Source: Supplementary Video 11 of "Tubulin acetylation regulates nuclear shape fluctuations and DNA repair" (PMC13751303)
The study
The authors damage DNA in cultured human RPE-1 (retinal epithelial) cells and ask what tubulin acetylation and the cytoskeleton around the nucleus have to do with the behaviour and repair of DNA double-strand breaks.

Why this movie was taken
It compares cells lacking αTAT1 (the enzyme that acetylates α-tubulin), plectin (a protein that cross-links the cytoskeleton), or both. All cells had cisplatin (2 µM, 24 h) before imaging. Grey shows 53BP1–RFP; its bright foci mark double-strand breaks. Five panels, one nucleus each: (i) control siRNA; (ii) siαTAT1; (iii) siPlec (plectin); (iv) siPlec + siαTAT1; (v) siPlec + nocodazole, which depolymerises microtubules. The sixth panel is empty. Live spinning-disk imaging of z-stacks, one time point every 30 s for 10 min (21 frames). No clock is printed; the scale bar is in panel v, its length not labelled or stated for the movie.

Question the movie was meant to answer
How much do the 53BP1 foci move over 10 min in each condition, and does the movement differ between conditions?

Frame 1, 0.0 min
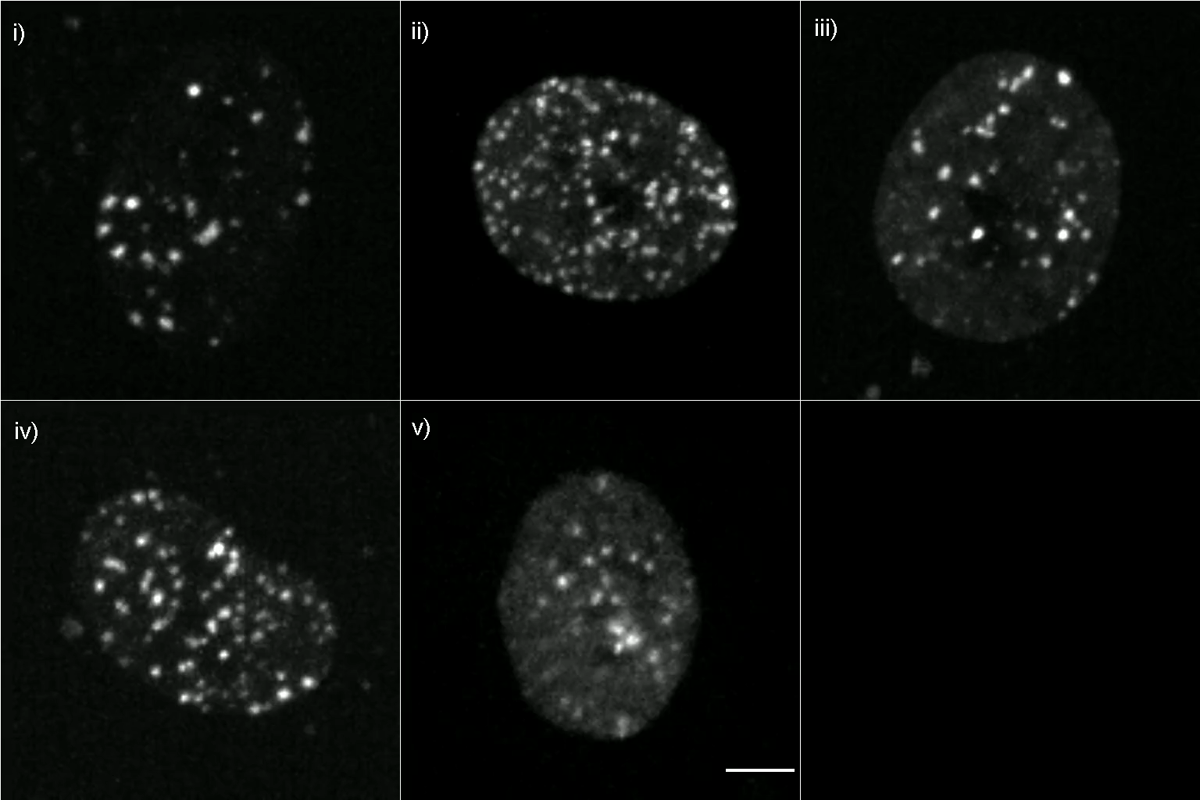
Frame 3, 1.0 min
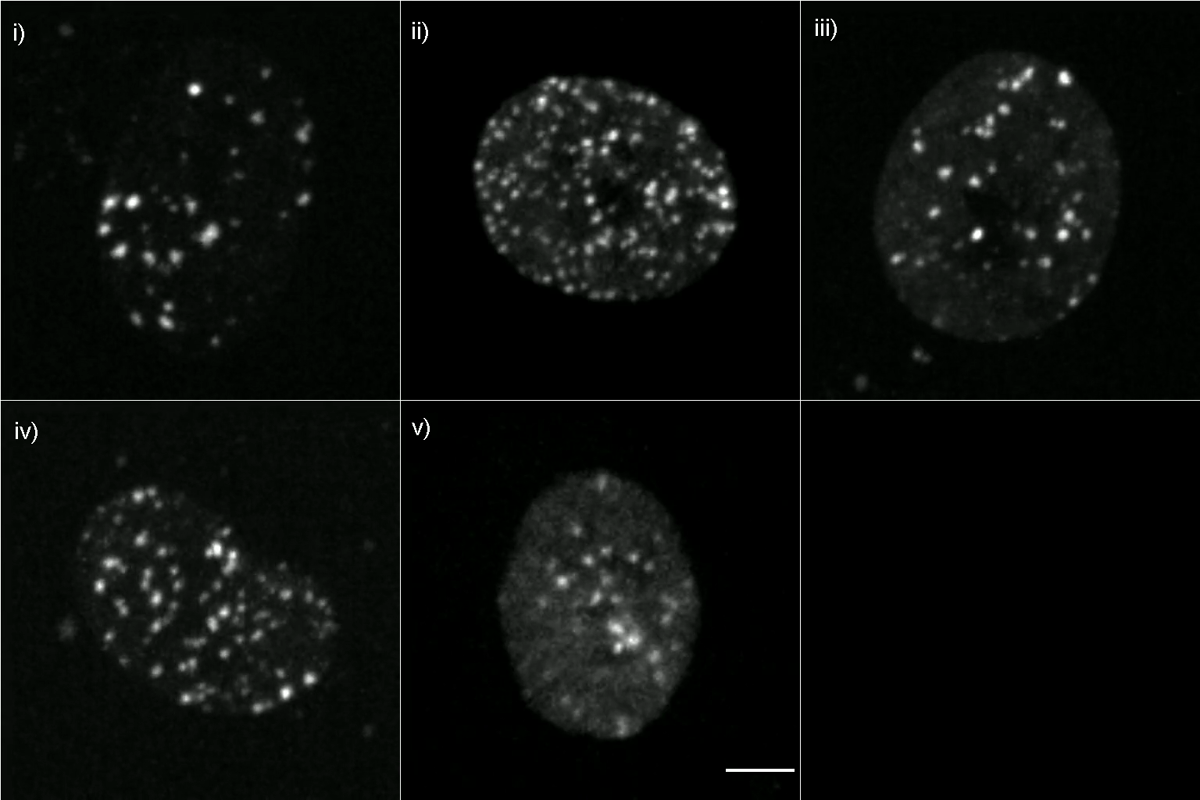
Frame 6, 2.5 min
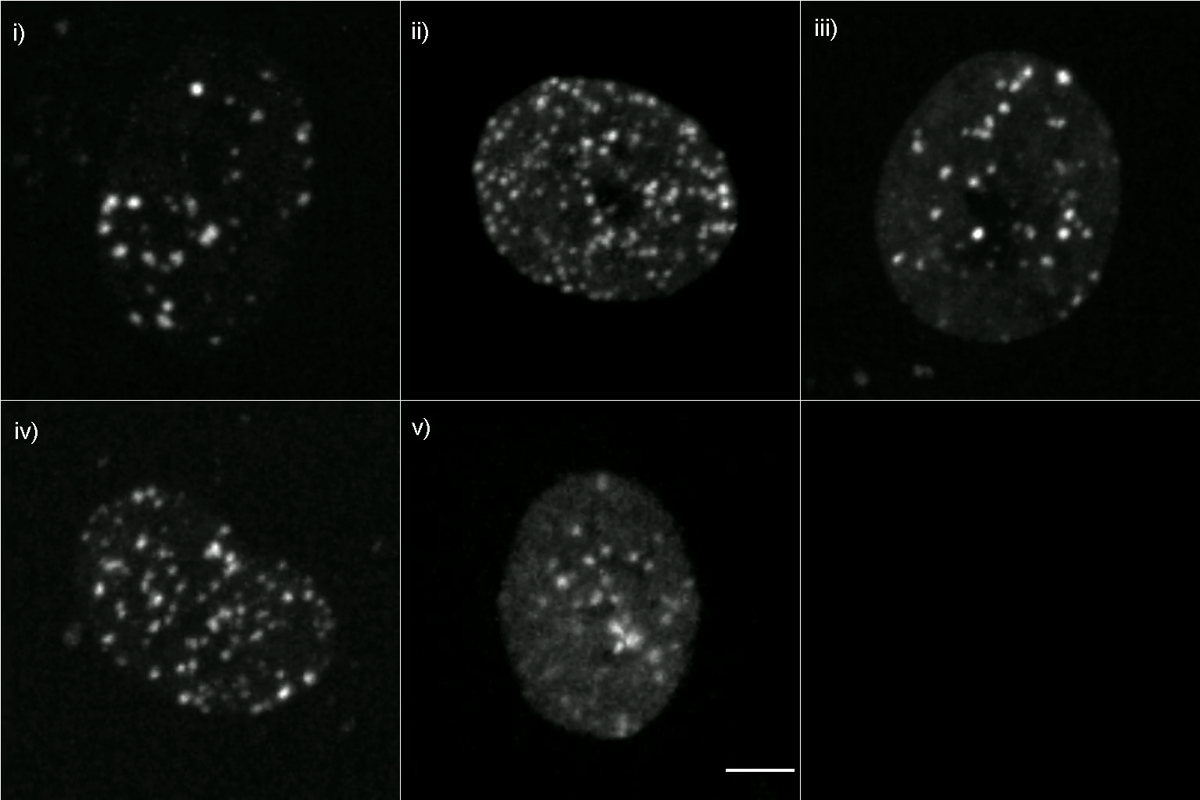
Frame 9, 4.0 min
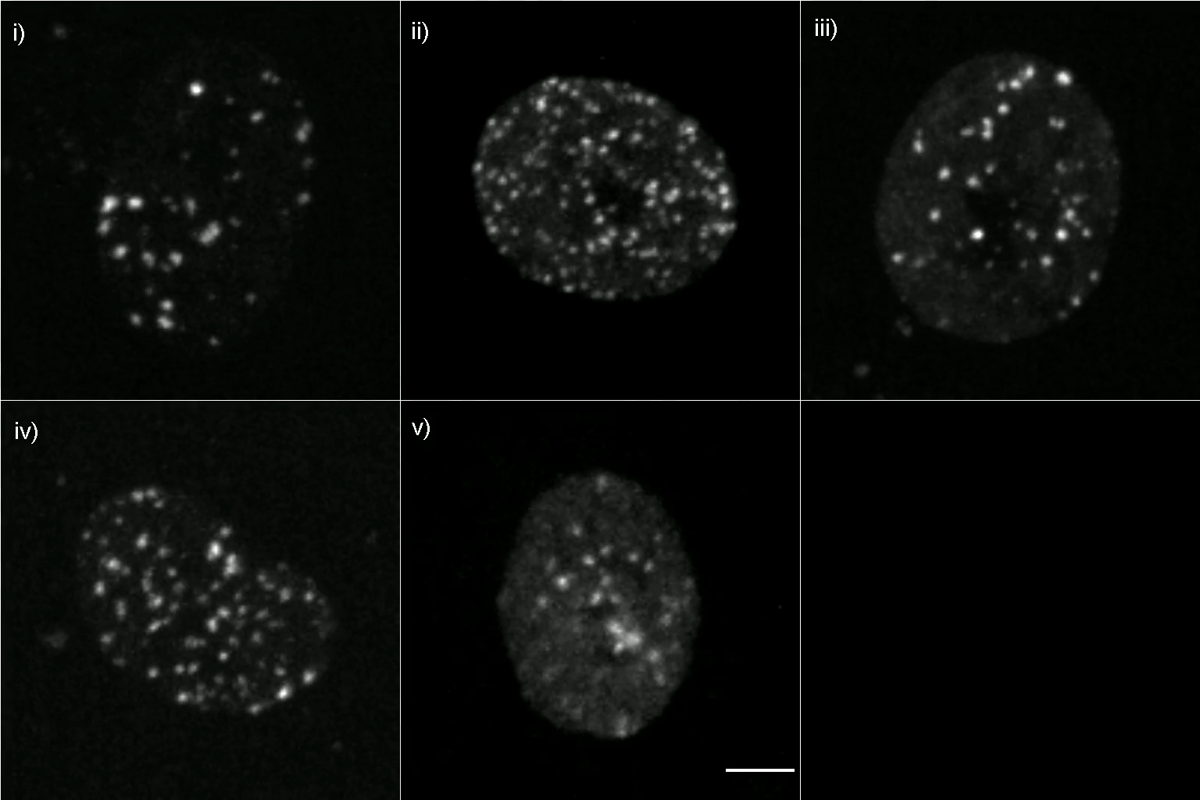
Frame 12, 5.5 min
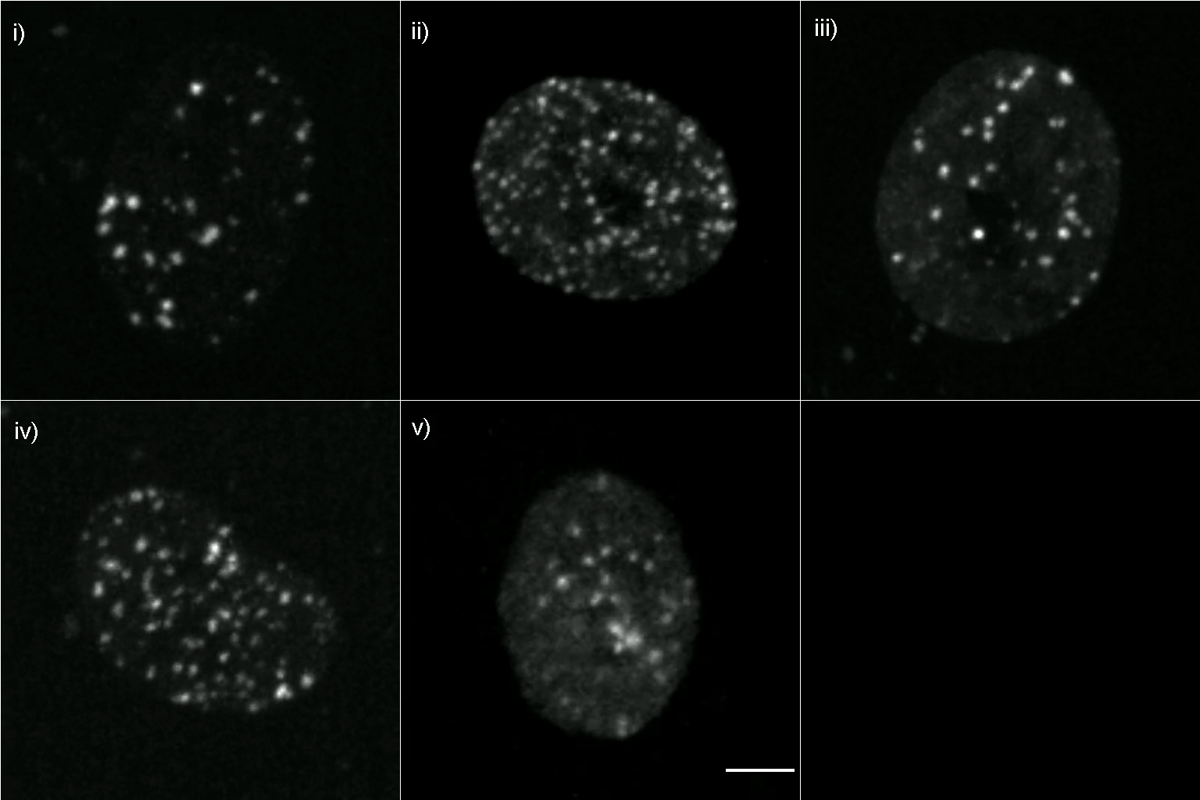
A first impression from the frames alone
Losing αTAT1 does not calm the plectin-depleted nucleus, but the nocodazole-treated nucleus is nearly still. Seen: the doubly depleted nucleus keeps rearranging its 53BP1 foci, while the siPlec + nocodazole pattern hardly changes. After removing whole-nucleus drift and rotation, my tracking put the doubly depleted and siPlec nuclei in overlapping ranges and the nocodazole nucleus clearly lowest. Inference: without plectin, agitation of damaged chromatin may need microtubules but not their αTAT1-dependent acetylation. Plectin loss could let unacetylated or dynamic microtubules, or actin, push on the envelope by another route. There is one cell per condition, and the moving nucleus is also the indented one.

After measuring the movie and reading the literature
Breaks keep moving without acetylation once plectin is gone
In this movie, with one nucleus per treatment, DNA breaks in a plectin-depleted nucleus keep jiggling when the microtubule-acetylating enzyme is also removed but nearly stop when microtubules are dissolved, which is the result the source paper itself states.

What cannot be tested comes first. The movie has one nucleus per condition, so it cannot show an effect of treatment; and vimentin, actin, force and acetylation are not imaged in it. The figure that plots this experiment, Extended Data Fig. 6j, could not be opened; its legend and the text could.

Within those limits the observation holds. After translation, rotation, stretch and shear were removed, the median focus gained 4.05 px² of mean squared displacement over 8 min in the siPlec nucleus, 4.40 px² in the doubly depleted nucleus, and 0.28 px² in the siPlec + nocodazole nucleus. The first two are not distinguishable on this measure. The order survives nine detector settings and matching for brightness. The nocodazole nucleus is dim and fading, and a permissive tracker failed on it, so I planted real motion in it: the tracker recovered about 70% of it, and none when none was planted. The notch of the double nucleus is not the source: motion is unrelated to distance from it. The rim is most mobile in the double nucleus and least with nocodazole.

Several measurements cut the other way. At the shortest lag the double nucleus moves more than siPlec, so the two are not identical. Path length, closest to the paper's metric, barely separates siPlec from nocodazole in these rendered frames. Control and siαTAT1 do not separate in this movie. Near-stillness under nocodazole recurs in Video 3 but not in Videos 2 or 10; in Video 10 the siVim + nocodazole nucleus (1.70 px²) is lower than siVim + siαTAT1 (4.35, p=0.012) but no lower than control or siαTAT1.

The reader's main inference, that without plectin the motion needs microtubules but not αTAT1-dependent acetylation, is the paper's stated conclusion from 18 to 28 cells per condition, citing this movie. The paper's mechanism is that acetylated microtubules clear the vimentin cage, and plectin loss does this without them. The side suggestion of actin is untested; the still siPlec + nocodazole nucleus speaks against it. The proposed refuter, residual acetylated tubulin, is faintly present on the blot, but looks no stronger than in siαTAT1 alone.

Nothing new remains beyond an independent check of a published result.

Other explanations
1. Cell-to-cell variation: with 1 nucleus per condition this cannot be excluded from the movie. About 15% as the main reason for the size of the contrast. For: nocodazole nuclei range from 0.28 to 1.70 px² between Videos 11 and 10, and control nuclei vary as well. Against: the paper's 18-28 cells. 
2. The notch makes the double nucleus move. Motion is unrelated to distance from the notch, and the oval siVim+siαTAT1 nucleus also moves. About 5%. 
3. Dim foci hide motion under nocodazole. Rejected by brightness matching and planted motion. About 3%. 
4. Residual acetylated tubulin. The reader named this as a refuter, and a faint band does remain in the double lane; it looks no stronger than in siαTAT1 alone (lane order inferred, band not quantified). About 5%. 
5. Actin pushes the double-depleted nucleus. Untested; siPlec+nocodazole being nearly still argues against it, as does the paper assigning actin to large persistent breaks. About 5%. 
6. A nocodazole effect other than force loss (4 h). Untested. About 10% as a contributor.

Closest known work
PMC13751303 (source, opened): same comparison, movie and conclusion. Left as new: nothing beyond an independent check with affine motion removed and a noise-floor test. 
PMC12174318 (opened passages): in BRCA1-deficient mouse fibroblasts with PARP inhibitor, nocodazole and taxol reduce break mobility; no plectin or αTAT1 test in the passages returned, and nocodazole leaves envelope invaginations. 
PMC7012618 (not opened, abstract only): kinesin Kif2C promotes break mobility; different factor. 
Lottersberger et al. 2015, Cell: named in the peer review file for microtubule-dependent mobility; searched, not found in the open set, not opened.

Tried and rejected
Permissive detection of up to 120 spots: followed haze in the nocodazole panel. Path length: dominated by localisation noise. Micrometres: not used; a 10 µm bar would make these nuclei about 30 by 40 µm, larger than expected for RPE-1 (established knowledge), and panels may be scaled differently. Video 3 IR 8 h: only 10 usable tracks, whole-nucleus motion large. Earlier statement that 2 of 3 movies repeat the low nocodazole result: narrowed, since only Video 3 shows near-stillness. Not possible here: more nuclei per condition, actin inhibition, acetyl-tubulin stain in the filmed cells.

